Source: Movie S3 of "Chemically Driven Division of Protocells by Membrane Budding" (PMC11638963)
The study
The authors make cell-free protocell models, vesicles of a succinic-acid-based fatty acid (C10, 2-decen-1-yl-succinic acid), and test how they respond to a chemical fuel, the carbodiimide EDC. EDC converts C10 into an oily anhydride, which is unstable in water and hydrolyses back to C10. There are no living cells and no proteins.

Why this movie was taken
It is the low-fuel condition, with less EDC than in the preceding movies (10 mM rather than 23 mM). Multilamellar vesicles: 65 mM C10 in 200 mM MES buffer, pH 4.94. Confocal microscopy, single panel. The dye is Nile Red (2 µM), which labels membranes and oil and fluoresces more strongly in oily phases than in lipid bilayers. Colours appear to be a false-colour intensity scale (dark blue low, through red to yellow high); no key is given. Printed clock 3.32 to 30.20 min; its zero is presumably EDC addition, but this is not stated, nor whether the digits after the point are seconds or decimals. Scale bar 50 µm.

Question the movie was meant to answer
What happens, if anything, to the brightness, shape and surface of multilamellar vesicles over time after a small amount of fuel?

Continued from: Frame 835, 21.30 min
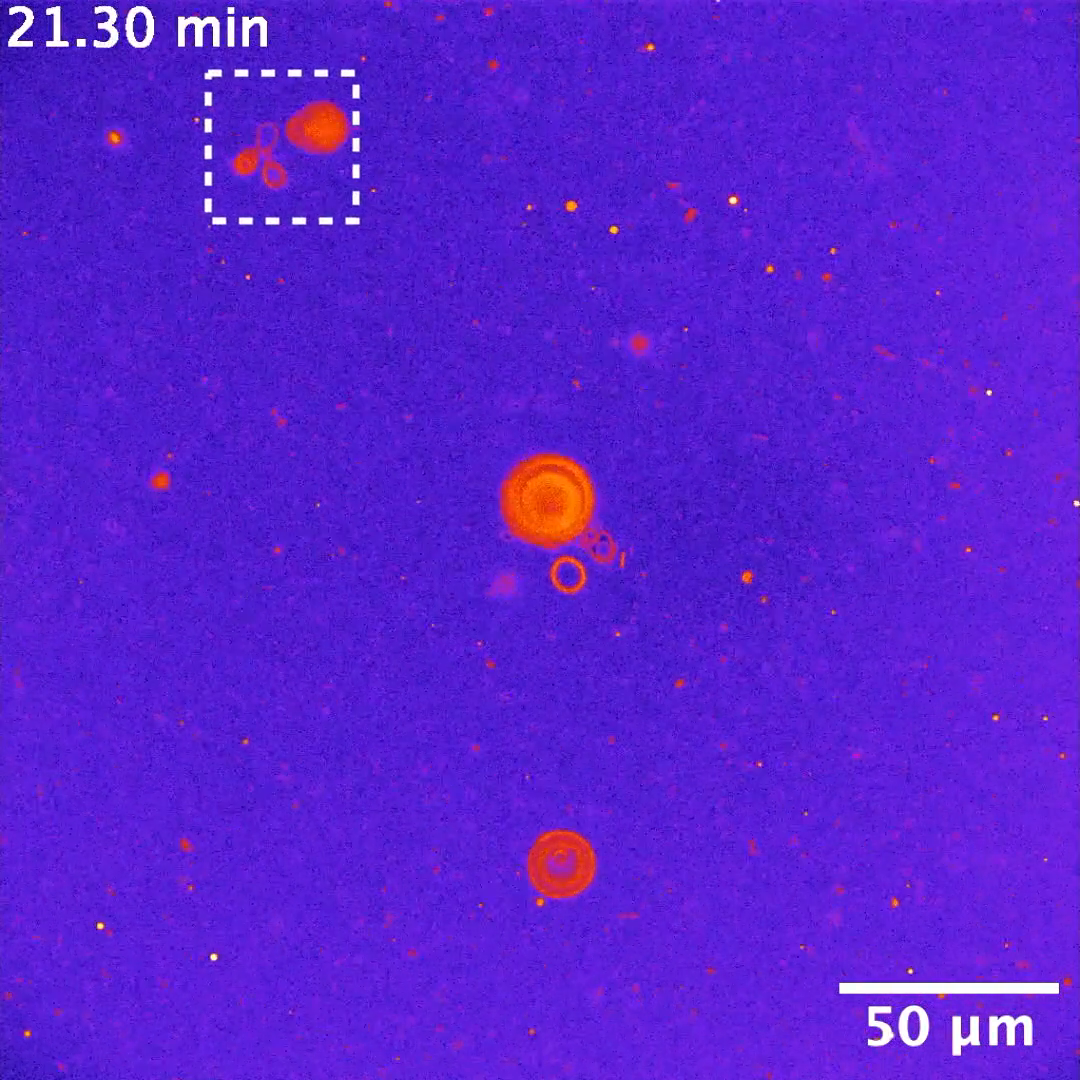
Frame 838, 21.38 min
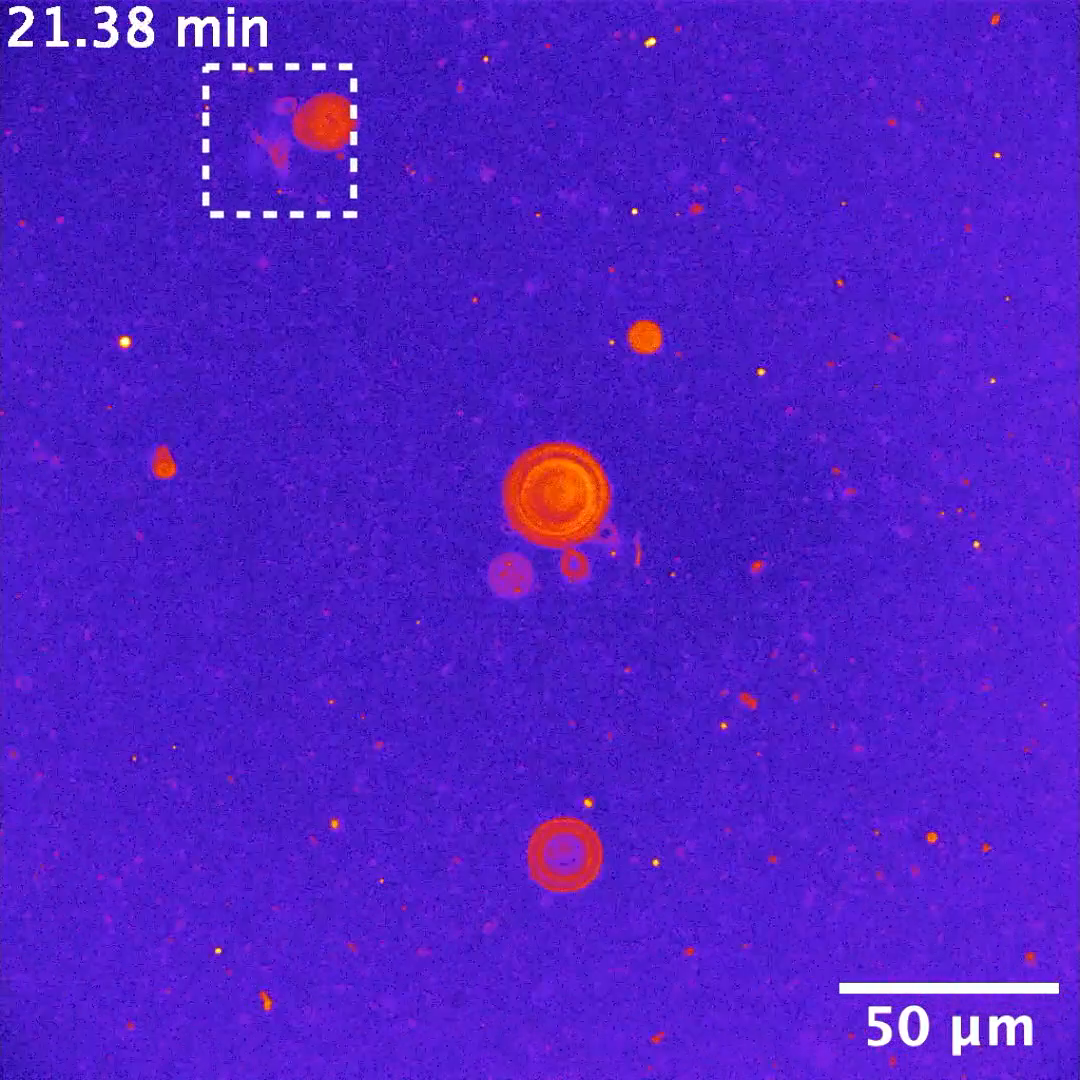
The large vesicle has kept more of its outer shells than its narrow profile implied: the profile widens from about 22 to 25 µm in roughly 5 s, too fast for membrane growth. The section has evidently moved nearer its equator, though the profile remains below the original 27 µm.

Other structures change with it. The lower vesicle widens to about 17 µm with a clearer lumen, a blur above the large vesicle becomes a dense 8 µm disc, and the remote lobes fade to haze beside their neighbour. None of this requires fusion, swelling or oil formation.

The putative daughter vesicle now appears as a smaller, thicker-walled ring touching the body, as expected if the section cuts it near its top. It could be adhering, joined by a neck, or only overlapping in projection, so its separation is less secure. The haze beside it resolves into a faint, round vesicle about 10 µm across with a few Nile Red-rich specks, probably a loosely layered vesicle enclosing particles.

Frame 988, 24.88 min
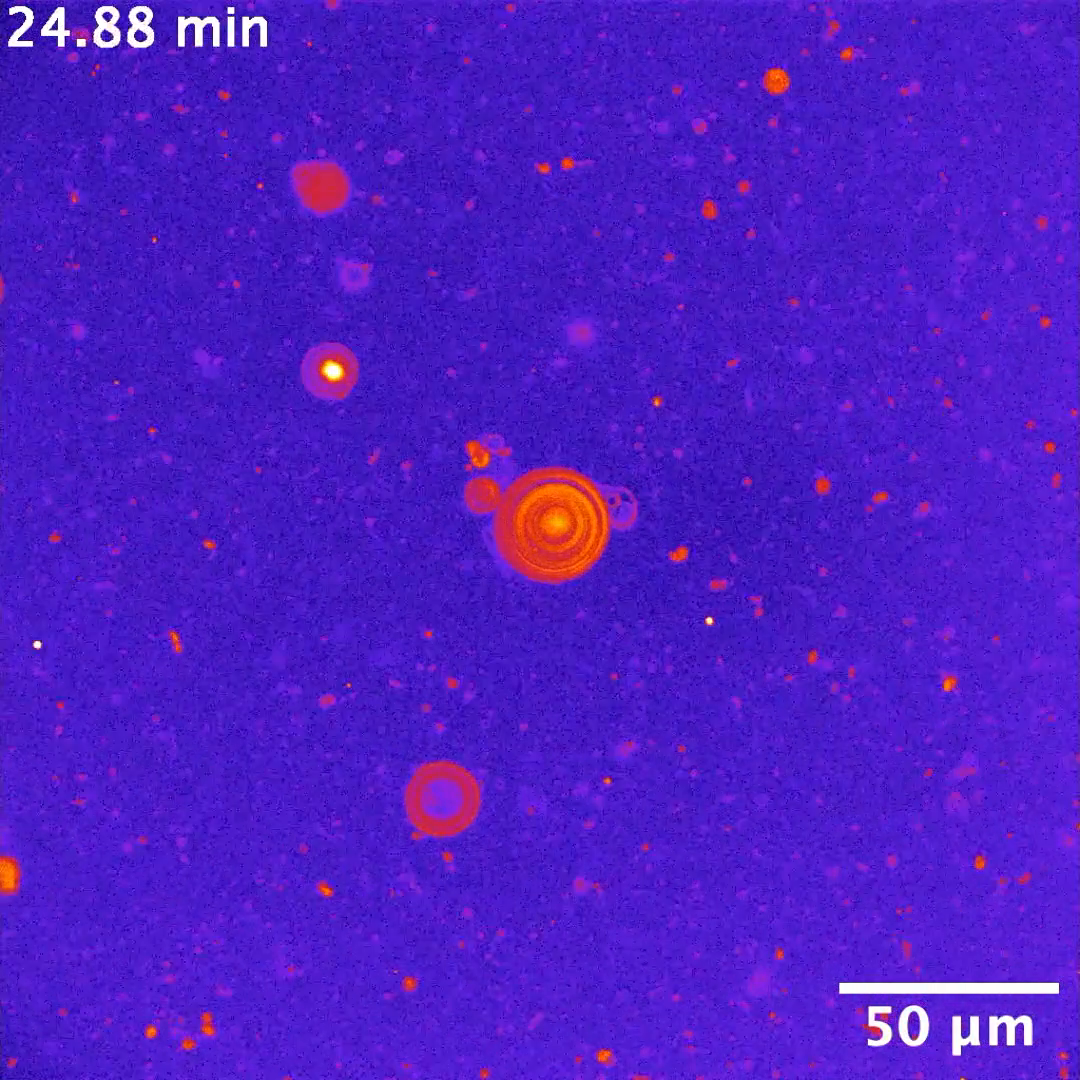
The large vesicle has kept its full onion structure: its profile recovers from about 25 to 27–28 µm with many distinct shells. Most of that change falls between 22.5 and 22.7 min, when the compact core returns, loops and a rounded compartment appear on one flank and the pale neighbour shows its own bright inclusion, all within about 15 s. A rise of the section to near the equator explains them together and makes shell loss unlikely. The core is brightest at 24.0–24.3 min and then fades, so strongly Nile Red-rich material remains, either trapped anhydride or dense membrane.

The surface keeps its outgrowths. The double loop persists on one flank, and the putative daughter ring stays beside the body until about 22.6 min and is seen there again at 24.3 min, suggesting adhesion or a hidden neck.

One thin-walled lobe of the released assembly shows from 22.7 min as a ring below the dense remote neighbour, blurs by 23.8 min, and a similar ring appears at 24.75 min, about 19 µm from that neighbour instead of 12. It is probably the same lobe coming loose.

Intense points in the medium thin out abruptly with the same section change, while faint specks increase more gradually. The first is therefore not oil clearing; small vesicles assembling from regenerated C10 could add to the second.

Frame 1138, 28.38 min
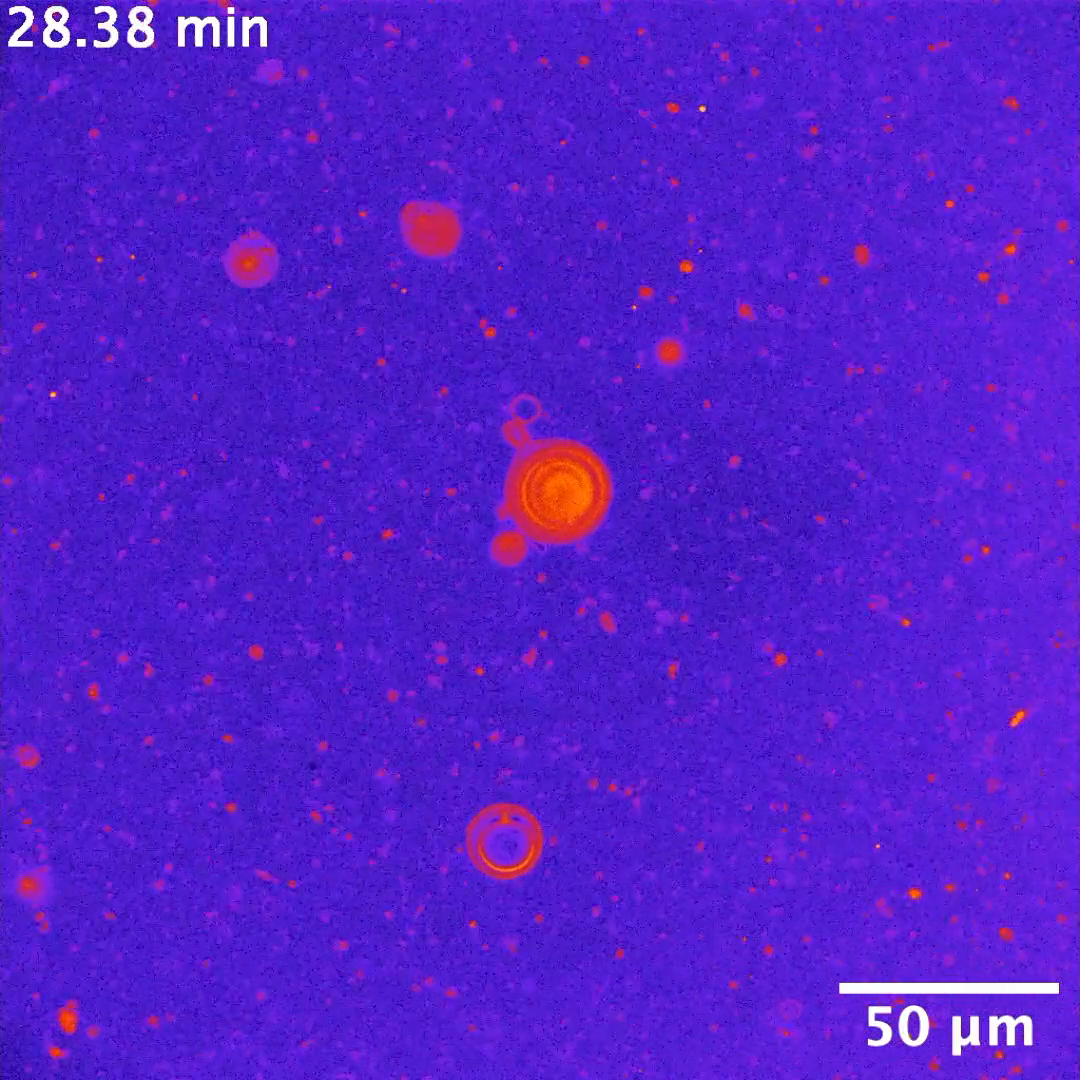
The large vesicle now gathers membrane as well as bearing it. A thin-walled, water-filled vesicle closes from about 73 to 20 µm between centres, the approach slowing near 27 min, and ends beside a small compartment at the vesicle's surface. It is probably a lobe of the earlier released assembly, since a similar ring had just lain beside the dense remote neighbour, though it was out of view for nearly a minute between the two. If so, a former outgrowth drifts back and adheres, and attachment here is reversible. A passing vesicle or an unseen tether shortening could look the same.

The denser rounded compartment moves about 70–80° around the body while staying beside it, so it is probably adherent or joined by a neck. The opposite flank's loop disappears, perhaps out of section.

The lower vesicle's wall now shows distinct shells, with a Nile Red-rich crescent and an off-centre inner ring. Water separating its bilayers would fit, but so would rotation.

The large vesicle's core brightens again near 26.6 min, then is gone by 27.7 min as the profile narrows toward 25 µm and the pale neighbour's inclusion dims. A shared section shift explains this better than synchronous anhydride clearance.

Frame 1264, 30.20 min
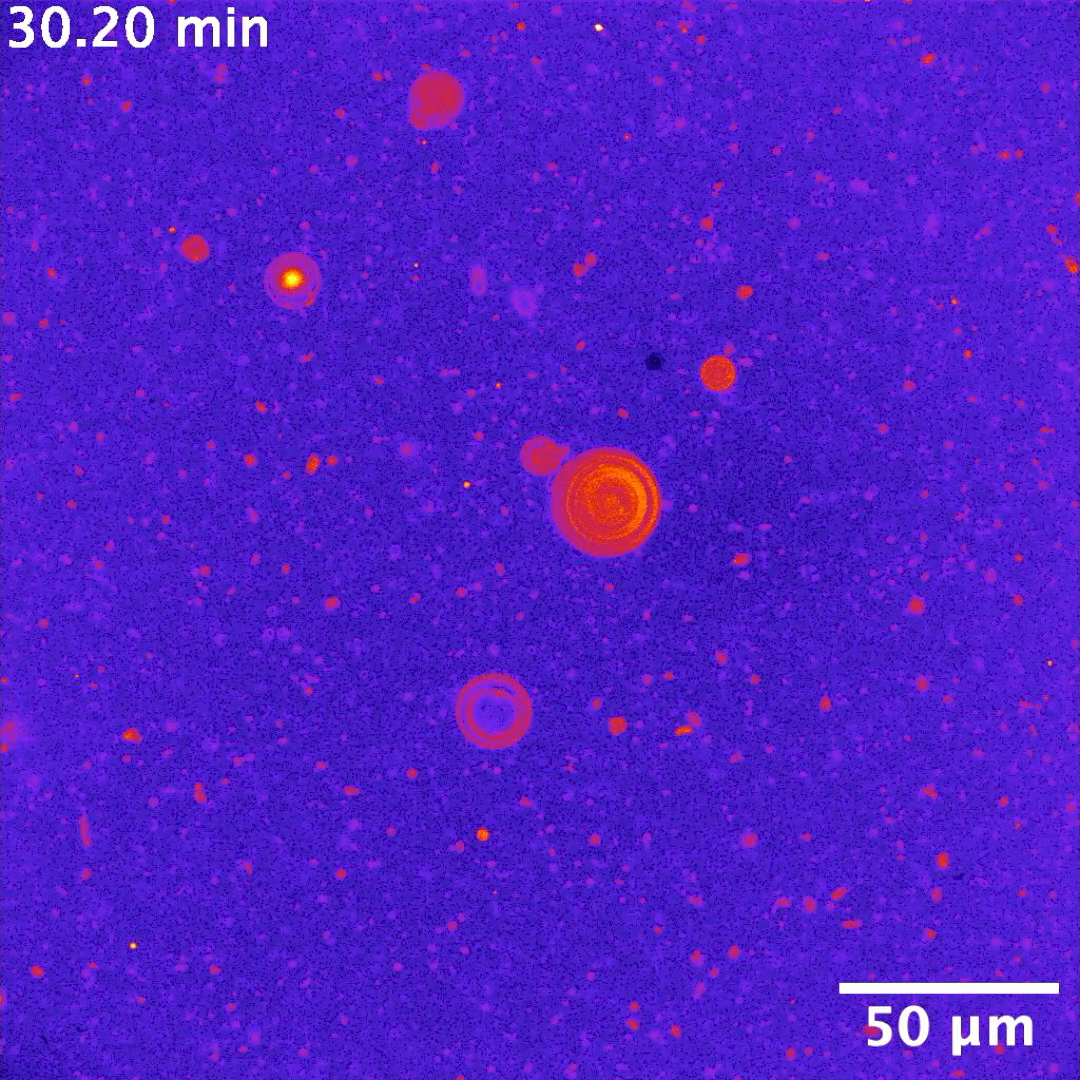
The large multilamellar vesicle ends as a closed onion about 25 µm across, so this modest fuel dose has not visibly disrupted it. After holding steady for most of the previous eight minutes, its Nile Red signal falls by nearly a tenth from 28.4 to 30.20 min while the medium stays level. Slow clearance of remaining anhydride would fit, but the shells in section also change.

The dense compartment turns back about 30° around the body up to 29.84 min, opposite to its earlier movement, so adhesion on fluid membrane or the pair rocking is likelier than steady travel. It then drops out of view as the section shifts. At 30.20 min a similar compartment sits about 50° farther round, but its identity with the first was not followed. The thin-walled ring stays beside its small compartment until 29.84 min, supporting lasting attachment, and then vanishes with the same shift.

In the lower vesicle, a strongly Nile Red-rich inclusion sits in the dye-poor gap between shells from about 28.7 to 30.1 min, as trapped oil or a small dense vesicle would, and is out of view at 30.20 min. The pale neighbour's inclusion is bright at 29.84 min and nearly gone at 29.92 min, just as the large vesicle's core shows faintly, so the two lie at different heights. The lower vesicle closes from about 72 to 54 µm in the last 25 s, which suggests flow.

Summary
C10 membranes form onion-like multilamellar vesicles. EDC should convert some C10 to oily anhydride, which water reopens to C10, so oil and bilayer area can both change as fuel is spent. The large vesicle brightened quickly to about 3.75 min, was briefly misshapen while flow carried it, and had dimmed again by 8 min. Thin loops lay beside it from the first minute of recording. They reached about 20 µm by 7.6 min and 40 µm by 11.50 min, joined by a strand that was last continuous near 11.2 min; the outer assembly then receded to 89 µm by 18.44 min, so it was probably released. A second outgrowth was glimpsed on the underside at 13.0 min and seen at 17.3 min as a chain of compartments with a narrow waist. By 18.6 min its outer tubule lay apart, and by 21.24 min it had rounded into an 8–9 µm compartment. Anhydride hydrolysis probably gave the outer bilayers excess area, which bent into tubules and closed compartments. From 22.7 min the section returned to the equator and showed intact shells, and a thin-walled vesicle, probably a released lobe, later drifted back and stuck. At 30.20 min the vesicle was still a closed onion.

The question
The movie answers it partly. Shape is clearest: apart from a brief distortion near 3.7–3.9 min, the body stays round and multilamellar (3.32, 14.02, 30.20 min), and its narrower profiles are off-centre sections. The surface carries loops throughout, and compartments appear to come free twice (11.2–12.6 and 17.3–18.6 min). That fits the authors' caption, which calls this daughter formation and division, and their box following the first outgrowth from about 7.4 to 22.6 min. Pinching itself is never caught, and some compartments stay beside the body, where a neck may persist; a bud joined by a neck is not yet a separate daughter (PMC9224789).

Brightness has two phases. On the display scale the vesicle goes from about 50 at 3.32 min to 90 at 3.75 min and back to 70 by 8.4 min, while the medium only creeps up, as a pulse of anhydride would. A companion 10 mM movie (S5) also shows a vesicle dimming steadily from about 5 to 8 min. The slower rise to about 130 by 20 min comes with a brighter medium, the vesicle staying close to three times the medium, so it may reflect dye or detector rather than oil; it falls to about 117 at the end. Without an unfuelled control or a pre-fuel frame, fuel cannot be shown as the cause, and loops already present at 3.32 min may predate it.

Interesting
First, a tubule about 14 by 6 µm rounds to 8–9 µm with little change in estimated volume (19.7–21.24 min), while the mother's inner shells stay stacked. I am fairly confident of the rounding, less of full separation. Fast z-stacks with an unfuelled control, and photobleaching of compartments to test continuity with the body, would help.

Second, strongly Nile Red-rich inclusions recur in the large vesicle (3.8–27.4 min) and in two neighbours (22.7–30.20 min). They come and go with section height. They may be anhydride sheltered from water, as droplets of related anhydrides slow their own hydrolysis (PMC5966463), or dense membrane. Their presence is fairly certain, their identity is not. Nile Red emission spectra or Raman imaging could tell oil from bilayer.

Third, faint specks in the medium are numerous before 6 min, fall to about a quarter by 13–16 min, and are numerous again after 27 min. Small vesicles may be consumed and then reassemble from regenerated C10, but a changing section height and a brighter medium also affect the count. My confidence is low. Light scattering and cryo-electron microscopy at matched times, with and without EDC, would test this.

